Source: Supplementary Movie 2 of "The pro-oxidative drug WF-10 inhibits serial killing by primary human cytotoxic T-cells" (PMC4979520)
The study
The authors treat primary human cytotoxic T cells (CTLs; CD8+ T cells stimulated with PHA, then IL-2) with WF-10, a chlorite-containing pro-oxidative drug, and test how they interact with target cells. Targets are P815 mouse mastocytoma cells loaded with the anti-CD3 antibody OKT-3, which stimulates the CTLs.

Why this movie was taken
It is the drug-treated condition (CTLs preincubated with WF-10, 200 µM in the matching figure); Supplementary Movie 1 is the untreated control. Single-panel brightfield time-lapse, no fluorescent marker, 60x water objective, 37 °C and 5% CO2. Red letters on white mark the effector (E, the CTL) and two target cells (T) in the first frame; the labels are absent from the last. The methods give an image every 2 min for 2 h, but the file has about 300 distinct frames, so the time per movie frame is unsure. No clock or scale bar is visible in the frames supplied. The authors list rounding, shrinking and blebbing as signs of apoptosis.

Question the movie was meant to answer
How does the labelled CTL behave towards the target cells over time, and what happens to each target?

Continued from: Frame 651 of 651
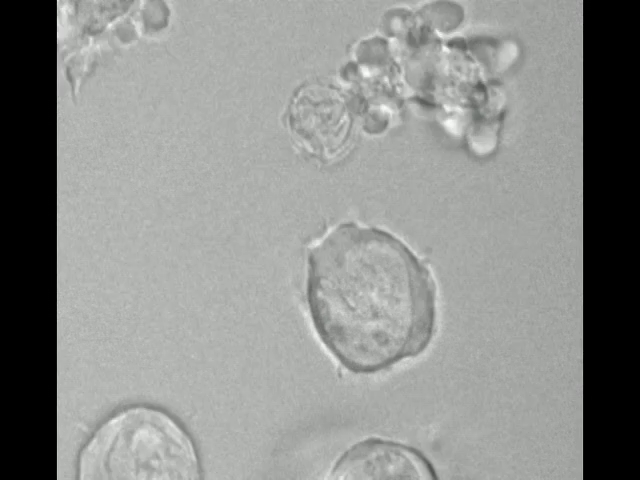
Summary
OKT-3 on each P815 target engages CD3 on the CTL. In CTLs generally, this builds an adhesive synapse that directs perforin and granzymes onto the target, and the CTL can then let go and attack again. Here the WF-10-treated CTL was already attached to a blebbing target at frame 1, so the lethal hit, if this CTL delivered it, was not filmed. The target shrank and reshaped its blebs (frames 21–103), and became a fragmented but cohesive corpse by frames 531–651, without clear final lysis. The CTL stayed joined to it, first closely, then through stretchable bridges of blebs and vesicles (frames 171, 311, 395, 651). It was not paralysed: it ruffled, stretched into a crawling shape (frame 161) and wandered roughly 20 of its own diameters in all, yet finished only about one diameter from where it began; drift and pivoting around the corpse contributed. It neared the second target repeatedly (frames 201–211, 301–311, 391–401, 591–641) without forming a visible conjugate. That target barely moved and stayed full-sized and unblebbed. The movie consists of 66 images, each held for ten frames; at the stated 2 min per image it spans about 130 min, close to the stated 2 h.

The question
The movie answers this clearly for behaviour, but only partly for mechanism. The CTL remained attached to the first target in every image, and its nearest approaches to the second (frames 301 and 391–401, about a quarter of a CTL diameter) produced no flattened contact; it had backed away at frame 651. The first target, already blebbing at frame 1, shrank and fragmented in a way that fits apoptosis (frames 185, 551, 651). The second survived the filmed period with only ruffles and spikes. In the untreated control (Supplementary Movie 1), the labelled CTL also starts on a blebbing target, but appears to spread onto its second target from about its frames 431–451, roughly 86–90 min at the same image rate, and that target is shrunken and irregular by its frames 671–731. The contrast fits failed detachment limiting serial killing under WF-10. The control CTL was itself slow to move on, and this is one CTL per condition, so the two movies alone do not establish the drug effect. They also do not show who killed the first target or whether the link is a functional synapse.

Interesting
1. The late link runs through the corpse's blebs and vesicles (frames 395, 651). The CTL may be held by sticky apoptotic membrane rather than a persisting synapse. The bridge is clear; its nature is a guess. In the control, vesicles still lay between the CTL and its first target while it spread on the second, so a vesicle bridge by itself need not prevent a new attack. Imaging LFA-1, CD3, CTL actin and target membrane, then blocking LFA-1 or phosphatidylserine binding, could separate these.

2. The CTL keeps ruffling while attached and nears a second OKT-3-bearing target without engaging it. Its adhesion and polarity machinery may stay committed to the corpse, or it may never have come close enough to bind. I am confident no conjugate was visible, but unsure why. Calcium and centrosome imaging, with laser cutting of the bridge, would test whether release restores attack.

3. The corpse repeatedly separates into lobes and regroups (frames 531–611). Residual contractility may drive this, though rotation could mimic it. In the control, the first target instead became a smooth, swollen sphere with another cell overlying or inside it, so corpses can end differently even without the drug. A cell at the far corner of the treated movie gains and loses rounded lobes, but it is mostly out of view and its death is not established. ROCK inhibition, caspase and permeability dyes, and targets-only controls would help.

